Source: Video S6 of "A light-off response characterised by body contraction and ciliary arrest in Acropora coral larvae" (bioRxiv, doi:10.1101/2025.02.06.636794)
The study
The authors switch white light on and off and record how the eyeless planula larvae behave, both swimming freely and held in place.

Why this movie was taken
It belongs to the body shape measurements. Two larvae, 5-6 days after fertilisation, are shown, apparently one after the other: larva #10 (2021 spawning) and larva #09 (2022 spawning). Each is held in seawater by a suction micropipette (at the right in the first and last frames), attached at the side wall or near the oral pole. No fluorescent marker in the larva is described; specks in the 2022 water may be the 1 µm beads used for flow measurement. A white LED from one side is turned on and off twice, in 90 s periods. "Light ON" and "(dark)" mark the periods; "dark" means only constant red imaging light (above 610 nm). Playback is 10x; a clock is printed and probably restarts for the second larva. Printed scale bars: 100 µm (first larva), 200 µm (second).

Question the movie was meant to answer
Does the larva's body shape change with the light condition, and if so how and when?

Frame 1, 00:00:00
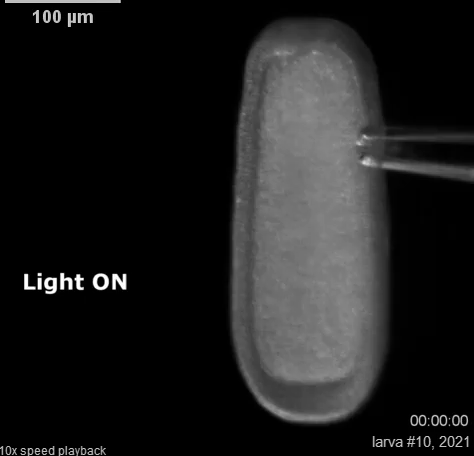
This coral planula is a two-layered, ciliated swimmer. A thin ectoderm, seen as the paler outer rim, surrounds a granular, strongly scattering endodermal core, probably rich in maternal lipid. The darker band between them probably includes the basal ectoderm and the thin mesoglea, though unlabelled scattered light cannot place that boundary exactly. In cnidarian planulae generally, beating ectodermal cilia drive swimming with the aboral end leading, while contractile epitheliomuscular cells alter body shape: longitudinal fibres shorten the body, and circular fibres narrow and lengthen it. Coral larvae have no eyes, so a light response probably begins with dispersed photosensitive cells. In the related Acropora palmata, one opsin lies in single sensory-like ectodermal cells concentrated at the aboral end, and another in the endoderm [PMC3515558].

Holding the larva by suction prevents it from swimming away, so its shape can be followed as white light is switched on and off. The red imaging light stays constant and serves as the "dark" condition.

At the start, under white light, the larva is a smooth, elongated rod, about 2.6 times as long as wide, with no constriction or bend. The slightly broader end away from the pipette is probably aboral, and its end wall looks thick. One frame cannot show whether this is a resting shape or one already set by light; the coming dark period provides the comparison.

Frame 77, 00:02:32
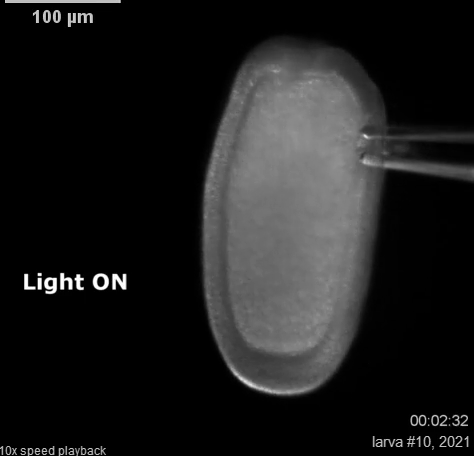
The larva shortens and thickens in the dark, then begins to lengthen again after white light returns. It shrinks from about 350 µm to 290 µm by 01:16 while widening from roughly 135 to 155 µm, holds that stubby shape at 01:44, and is still short at 02:08 under renewed light. By 02:32 it has regained about a third of the lost length. A slight shortening was already present at 00:24, before the dark label, so light may not explain all of it.

The opposite changes in length and width fit a body of nearly constant volume, with the core shortening and broadening along with the ectoderm. Darkness probably shifts the balance toward longitudinal contraction or relaxes circular fibres, with light reversing this; outline alone cannot separate these. The lag of many seconds suggests slow muscle tone rather than a twitch. A slight bend and tilt also develop, perhaps from uneven contraction around the held site. One cycle suggests a link to light, which a repeat must test.

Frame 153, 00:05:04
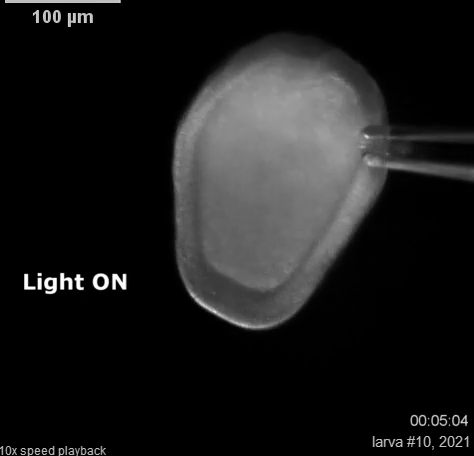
The larva shortens and thickens again in the second dark period, which strengthens the link between shape and light. Under light it lengthened only to about 315 µm and held there until 03:16, short of the initial 350 µm. From 03:20, still in light, it lost about 3% of its length while the free flank bulged locally near mid-body. A spontaneous contraction, probably uneven, can therefore occur without the cue. After light-off at 03:32 the bulge smooths and a much larger shortening follows, to about 290 µm by 03:48 and 250 µm by 04:16, with only a small regain near 04:48. At 05:04 the larva is still short and about 175 µm wide; light has only just returned, so no recovery would be expected yet.

Longitudinal contraction or loss of circular tension remains the likely cause, and the body thickens about as much as constant volume requires. It is now pear-shaped, widest near the pipette and tapering away from it, with the ectoderm below the holding site visibly thicker, as an epithelium compressed along its length would be. Suction may anchor and distort that side. Incomplete recovery suggests slow drift or handling stress alongside the light response.

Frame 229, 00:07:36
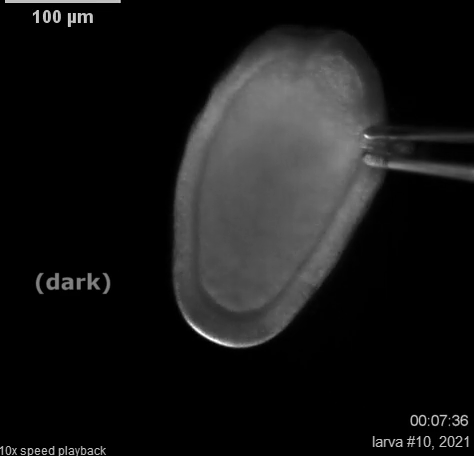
The larva completes a second light-driven lengthening, then shortens again in the dark. Under light it grows from about 255 µm to 285 µm by 05:28, 315 µm by 05:52 and nearly 330 µm by 06:24, narrowing from roughly 175 to 150 µm while its thickened ectoderm thins and the pear shape straightens. At 06:48, about 16 s into the dark, it has shortened by only about 5%. By 07:12 it is about 285 µm and plump again, and it roughly holds that length at 07:36.

Three dark shortenings and two light recoveries make light-controlled muscle tone more convincing, and this time the length was steady until light-off. Light probably relaxes longitudinal fibres or tightens circular ones, acting over tens of seconds. This recovery exceeded the previous 315 µm, which weakens my suggestion of progressive handling decline.

As the body lengthens, the end near the pipette flattens and the core beneath it becomes notched. This is probably the mouth region, which supports the opposite end being aboral. The holding-side flank slants again in the dark, so contraction or suction remains asymmetric.

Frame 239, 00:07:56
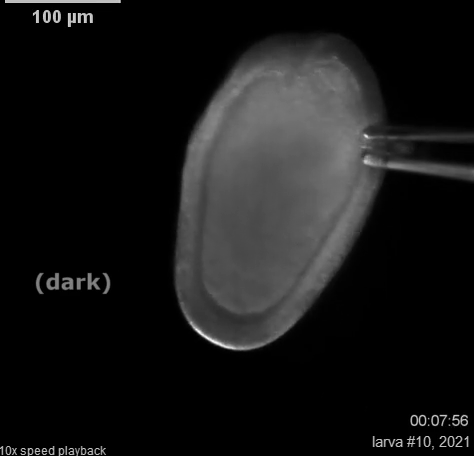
The larva holds its contracted dark shape rather than continuing to shorten: it stays near 285 µm long and 165-170 µm wide, with only a few micrometres of change. This plateau, also seen in the earlier dark periods, fits sustained muscle tone that settles at a new level. It is less extreme than the second dark period's 250 µm, so the depth of contraction varies even under the same cue.

The only local change is at the probable oral end. The whole tip settles back by a few micrometres, and the edge of the granular endodermal core becomes crisper around its central notch, while the paler tissue above keeps about the same thickness. The notch was already present during the previous lengthening, so it is a standing feature, perhaps tissue around the mouth and a developing pharynx, rather than a new infolding. A small roll or focus shift could explain its sharper edge. The free flank gains a slight shoulder, and the aboral wall stays thick and smooth.

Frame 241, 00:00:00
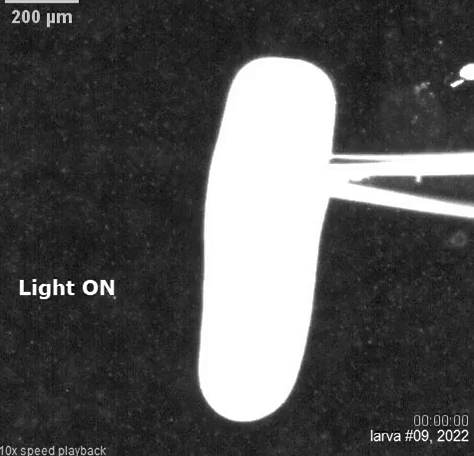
A different larva, from the 2022 spawning, now starts its own trial, so the jump to a longer, slimmer body is not larva #10 recovering from the dark. Under white light this animal is already an elongated, faintly curved rod, roughly 990 µm long and about three times as long as wide. Larva #10 also began elongated in light, at about 2.6 times, so this start fits a light-associated long posture, but only its own dark period can test that. The flatter end nearer the pipette is probably oral, by analogy with larva #10. Overexposure hides the ectoderm and core, leaving only the outline.

The size gap needs caution. By the printed bars, this larva has about fifteen times larva #10's volume. Rounded into a ball, it would be about 0.5 mm across and larva #10 only about 0.2 mm. Eggs of seven other Acropora species measure roughly 450-800 µm [PMC7378250], which fits this larva far better, so larva #10's bar may be miscalibrated and my earlier micrometre values too small; its proportional changes still stand.

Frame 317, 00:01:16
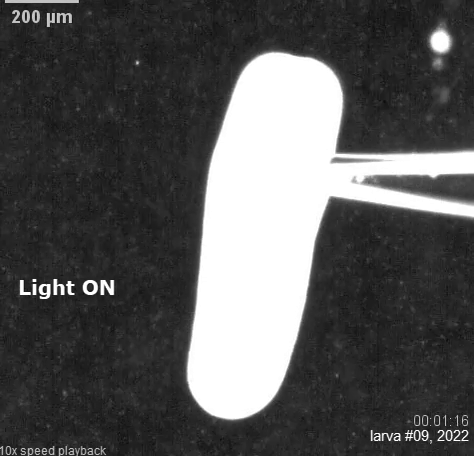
The larva holds its long posture under steady white light. After a brief dip of about 4% in length at 00:12, which has gone by 00:24, it creeps up to roughly 1,000-1,020 µm and stays about three times as long as wide. Its muscle tone is therefore nearly steady, with small fluctuations while the cue is constant. This gives a baseline: a dark response would have to exceed a few percent and last. Still being in light at 01:16 fits 90 s periods, but the dark comparison is yet to come.

The body also swings slowly by a few degrees around the held site and curves a little more. Uneven longitudinal tone probably bends it, while ciliary thrust against the pipette could turn it; the overexposed body shows neither cilia nor muscle.

A shallow dimple appears at the flatter end and persists to 01:16. It is probably the mouth, strengthening my tentative oral assignment, although a slight roll could have brought it into profile.

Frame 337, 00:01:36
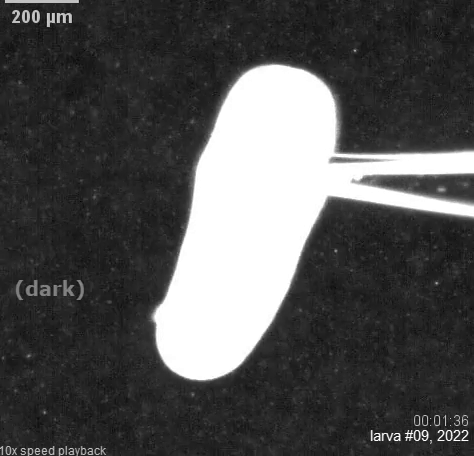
Larva #09 contracts soon after the light goes off, so the dark response now appears in a second animal. It stays about 1,000 µm long through 01:28 in light, is only about 2% shorter at 01:32 in the dark, and has dropped to roughly 890 µm by 01:36. This loss of over 10% exceeds its earlier 4% dip, while the trunk widens modestly, as expected at nearly constant volume. Longitudinal epitheliomuscular contraction is the likeliest cause. Most of the shortening takes only about four seconds, so my view of the response as slow tone alone needs revising: a fast contraction can begin it.

The larva also tilts about 8° further as its aboral end swings away from the pipette, and the flank on that side becomes concave. Longitudinal tone is probably stronger there, although changed ciliary thrust could add to the swing. The oral dimple disappears, perhaps through mouth reshaping or body roll. The nub near the aboral end is not a body protrusion: a loose particle hovers beside the flank at 01:32-01:34, and the swinging body then overlaps it.

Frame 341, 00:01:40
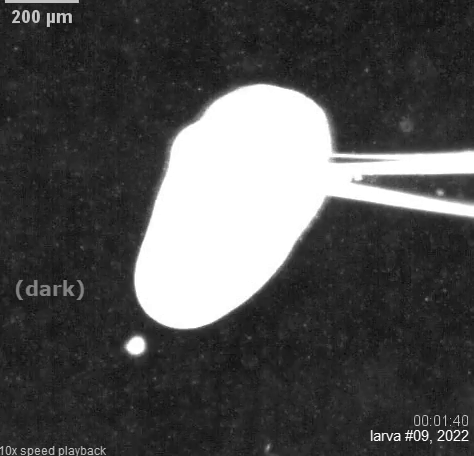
Larva #09's dark contraction is still running fast. The body shortens from about 890 to 830 µm by 01:38 and to roughly 730 µm by 01:40, losing more than a quarter of its length in light within about ten seconds of the light going off. The trunk swells from about 325 to 410 µm, as a nearly incompressible body must when longitudinal epitheliomuscular fibres pull it short. This pace strengthens the case for active contraction over mere loss of circular tension.

The flank opposite the pipette folds into a step and shoulder near the probable oral end. The body wall is probably buckling there as it shortens faster than it can thicken smoothly, or a local band is contracting harder. The larva also tilts roughly 10° further, again suggesting uneven tone, though the held site acts as a pivot.

The drifting particle lies clear of the retreating aboral end by 01:40. It has moved only slowly along the flank since 01:32, which suggests that the water beside the larva is not being swept past quickly now.

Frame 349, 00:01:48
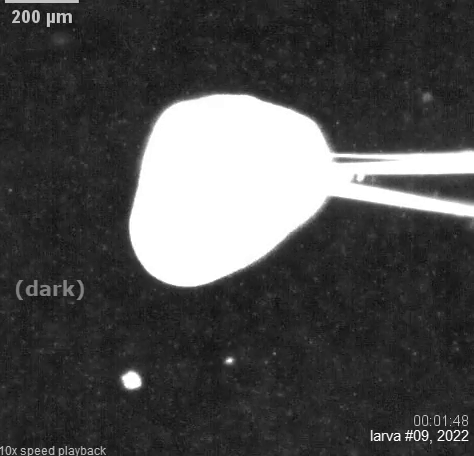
Larva #09 keeps contracting in the dark but is now slowing, as it rounds into a broad, three-sided pear. The body shortens from about 730 to 675 µm by 01:44 and to roughly 600 µm by 01:48, about 40% below its length in light, while its width grows from about 410 to 460 µm. Treating the body as round in section, its volume stays close to the starting value, so shortening and thickening match and the larva need not be losing fluid. Longitudinal epitheliomuscular fibres are probably nearing their shortest range as the compressed tissue resists.

The step on the free flank smooths into a rounded shoulder as the oral end flattens. This favours a passing buckle or contraction front over a fixed constriction. The flank between pipette and aboral end straightens, probably because suction anchors it.

The large particle drifts away from the larva at about 15 µm/s while a smaller one approaches at about 30 µm/s. Some water is therefore still moving, but slowly. In another tethered larva of this study, flow beside the body exceeded 500 µm/s in light and collapsed within several seconds of light-off. Weakened ciliary drive is thus likely here too, with the changing body shape and background currents as other movers.

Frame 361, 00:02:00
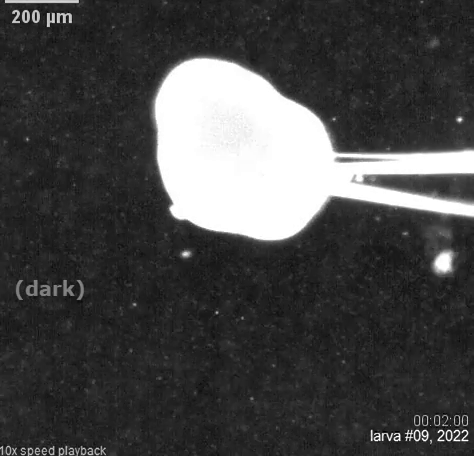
Larva #09 completes its dark contraction, then mostly reshapes while staying compact. The probable aboral end draws in until the outline is nearly as broad as long, about 500 µm each way by 01:52-01:54, roughly half the length in light. A ball holding the starting volume would be about 500 µm across, so this is close to full rounding-up at constant volume. Turning end-on could not mimic it, since the slim rod was only about 310 µm wide. Longitudinal muscle fibres have probably reached a sustained, near-maximal contraction about 20-25 s after light-off, a deeper contraction than larva #10's.

The body then becomes lopsided: the probable oral bulge narrows beside a persistent notch, the opposite flank dips slightly, and the far side flattens. Local tone, perhaps including circular fibres, could do this, with some rolling. The dimmer interior may simply reflect a thicker body. The persistent notch weakens my passing-buckle reading.

The large particle, now seen as a lobed clump, reverses course and reaches the larva at roughly 40-50 µm/s. The smaller one follows but slows from about 35 to 20 µm/s by 02:00. The retreating body can draw water after it, so this inflow does not show that cilia are still driving it.

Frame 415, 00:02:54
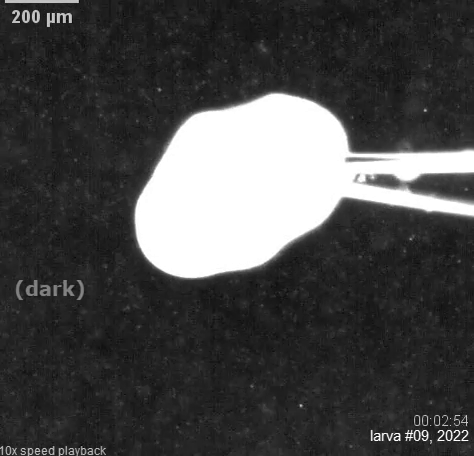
Larva #09 stays compact through most of the remaining dark period, then partly lengthens before the light returns. It holds about 500 µm each way until about 02:32, extends to nearly 650 µm by 02:42, snaps back to about 600 µm within two seconds, then lengthens again to roughly 640 by 420 µm at 02:54, still well short of its 1,000 µm in light. Longitudinal fibres have probably relaxed partway from peak tone, perhaps because the response adapts. The brief relapse shows that they can still contract, so recovery is a contest of tone, not simple slackening. Shallow waists on both flanks suggest local circular contraction.

The free end re-extends along nearly the axis it held at 01:44, so large turning is not needed to explain the new length. Some rolling remains possible and makes the oral and aboral ends harder to trace.

The water quietens and then stirs again. Specks near the larva creep at 10 µm/s or less around 02:04-02:12, and many move at 20-40 µm/s from about 02:16, before lengthening starts. Cilia may have nearly stopped and then resumed, though they are not visible here. The clump at the surface hardly moves until it is lost from the outline by 02:20. Because this lengthening begins in the dark, light cannot have triggered it.

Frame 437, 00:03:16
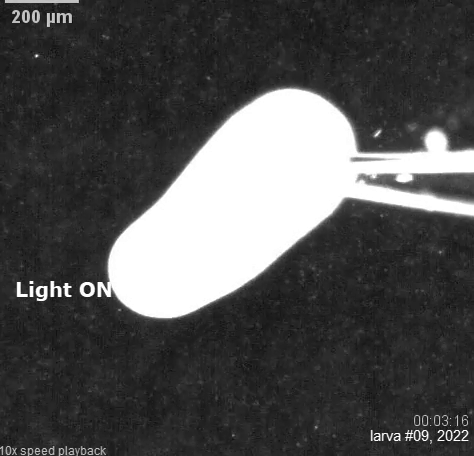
Larva #09 keeps lengthening across the return of light, so this recovery continues one already under way in the dark. The body grows from about 650 to 690 µm by 03:00, before the light label. Under light it reaches roughly 740 µm at 03:08 and nearly 800 µm at 03:16, still about a fifth short of its earlier 1,000 µm. The pace is only slightly faster in light, if at all, so light may support or complete the elongation but did not start it.

The trunk narrows from about 440 to 350 µm as the free end pushes away from the held end. A body merely swinging into side view need not slim, so this favours real elongation, though some turning may add to it. Longitudinal fibres are probably relaxing while circular tension squeezes the trunk. The waist on the held side smooths first and the free flank's shoulder flattens by 03:12, as if uneven local tone is giving way to a more uniform state. The body also swings a few degrees around the pipette.

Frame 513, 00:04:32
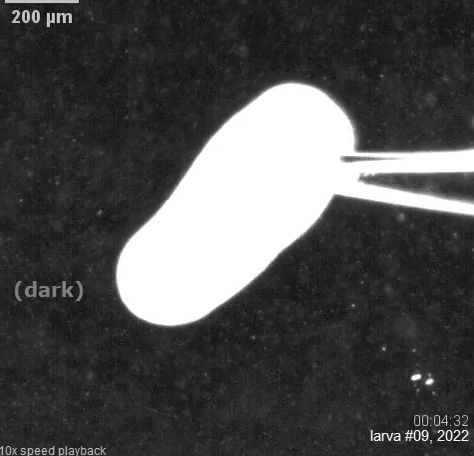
Larva #09 nearly finishes relengthening under light, then shortens slightly before the second dark period begins. It grows from nearly 800 µm to about 850 µm by 04:00 and holds there until about 04:08. Longitudinal fibres have probably settled at a new resting tone, about 15% short of the original 1,000 µm; larva #10's first recovery also stalled early. Persistent shallow waists, with a small new kink in the held flank, suggest some uneven local tone remains.

From about 04:10, still in light, the larva shortens slowly, to about 830 µm by 04:20 and 800 µm by 04:30. At 04:32, the first dark frame, it is near 790 µm. Most of this 7% loss therefore precedes light-off and cannot be a response to it. The trunk does not widen as constant volume would require, so part of the change is probably the free end tilting out of the focal plane rather than muscle contraction. The free end also begins to swing away from the pipette, reversing a slow swing during the light period. Whether darkness adds a true contraction must be judged from the next seconds, using widening as well as shortening.

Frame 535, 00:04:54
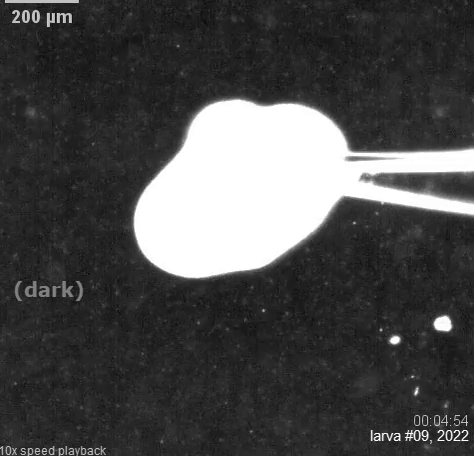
Larva #09 contracts again in the dark. It first shortens from about 795 to 735 µm by 04:44 with no widening, which continues the drift begun in light and may largely be tilt. From about 04:46 the trunk swells from 340 to about 400 µm by 04:52, and the length drops to roughly 615-630 µm by 04:54. A clear contraction of longitudinal epitheliomuscular fibres therefore starts about 12-14 s after light-off, later than in the first response, which took about four seconds. At this stage it is also shallower, perhaps because of adaptation, fatigue or the shorter starting posture.

As before, the free flank steps into a shoulder near the probable oral end, and a notch then splits that end into two lobes. Its recurrence points to a preferred site of folding, such as the mouth region or tissue bent around the suction hold, rather than random buckling. The aboral end again swings several degrees away from the pipette, suggesting uneven tone.

Nearby particles drift toward the larva at about 10-15 µm/s, slowing toward 04:54. Residual ciliary flow, the withdrawing body or background currents could all carry them, so they do not tell us whether the cilia are beating.

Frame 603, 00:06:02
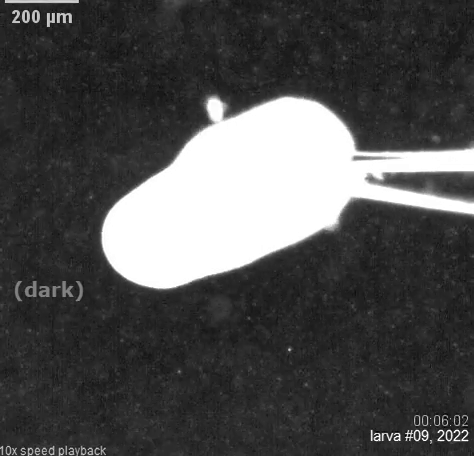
Larva #09 completes its second dark contraction, then relengthens well before light returns. The outline compacts to about 530 by 470 µm at 05:04 and 490 by 505 µm at 05:28. It therefore reaches about the same compactness as the first response, correcting my "shallower" reading, though more slowly. The contraction is not smooth: the free end pushes out briefly at about 05:08 and 05:20 and is pulled back each time, so tone seems to pulse before the fullest rounding. By 05:40 the body is near 650 µm long, by 05:52 about 730 µm, and by 06:02 roughly 750 µm with growth slowing.

Both sustained relengthenings start about a minute after light-off, suggesting a transient contraction that adapts: longitudinal fibres probably relax while circular tension helps slim the trunk. Light is not needed to begin either recovery.

The interior dims at maximum compactness, as before. The compact body again has about the width expected of a ball of nearly unchanged volume, so the shortening is real even if some rolling accompanies it.

The larger particles nearly stall from about 05:00 to 05:20, then move toward the larva at 20-30 µm/s just before it relengthens, and a clump reaches the held flank. This matches the first dark period and fits cilia that nearly stop and then resume, although no cilia are visible.

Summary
The planula is a two-layered, ciliated larva whose shape is probably set by opposing longitudinal and circular epitheliomuscular tone around a nearly incompressible body. Light-off appears to shift this balance toward shortening, presumably through dispersed photosensitive cells; no receptor, nerve or muscle is visible here.

Larva #10 began as a long rod about 350 µm by the printed bar (00:00:00). It shortened and thickened in three dark periods, to about 285 µm (01:16), 250 µm (04:16) and 285 µm (07:12-07:56), and relengthened under light to about 315 µm and then 330 µm (06:24).

Larva #09, about 1,000 µm long, contracted within seconds of light-off at 01:30, losing over a quarter of its length by 01:40 and rounding up to about half by 01:54. It began relengthening in the dark around 02:34 and reached about 850 µm under light (04:00). It drifted shorter from about 04:10, still lit, contracted clearly from about 04:46, was most compact near 05:28, and relengthened to about 750 µm by 06:02, still in the dark.

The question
Partly answered. Body shape does change with light: both larvae are long and slim in light, then shorten and thicken after light-off. In larva #10, compare 00:00:00 with 07:56; in larva #09, the light baseline (about 1,000 µm until 01:28) with 01:40 and 01:54. Thickening matches near-constant volume, so foreshortening alone cannot explain it. Repetition, three times in #10 and twice in #09, makes drift an unlikely sole cause.

The reverse step is less clear. Larva #10 relengthened under light, but larva #09 began in the dark (02:54, 06:02), so light is not always required. Small shortenings also began in light (larva #10 at 03:20; larva #09 at 04:10, perhaps partly tilt). Two pipette-held animals, no constant-light control and #10's doubtful scale bar limit the conclusions.

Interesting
1. Larva #09 relengthens about a minute after each light-off, whereas larva #10 largely holds its contraction, as does another tethered larva of this study filmed for over a minute in the dark. This could mean a transient "off" response that adapts at different rates. Brief partial extensions at 02:42, 05:08 and 05:20, each pulled back, suggest pulsing tone. Confidence is moderate. Longer dark periods and a constant-light control would test it.

2. Larva #09's probable oral end folds into a step and notch in both contractions, and larva #10's core is notched there as well. The mouth region may be a preferred site of contraction or infolding. Confidence is low to moderate, since suction or rolling could create the fold. Holding larvae at different sites and imaging labelled F-actin and calcium would help.

3. Water around larva #09 slows to roughly 10 µm/s or less about 30-45 s after each light-off, then moves faster shortly before the body relengthens. Cilia may stop and resume alongside muscle: in another tethered larva of this study, flow of over 500 µm/s beside the body collapsed within several seconds of light-off. Confidence is low to moderate, because cilia are invisible here, few particles can be tracked and body movement also carries water. In Nematostella larvae, neuronal control of shape appears separate from ciliary beating, and longer larvae swim faster [PMC13499137]. High-speed cilia imaging, with contraction blocked by a relaxant shown to spare cilia, would test the coupling.

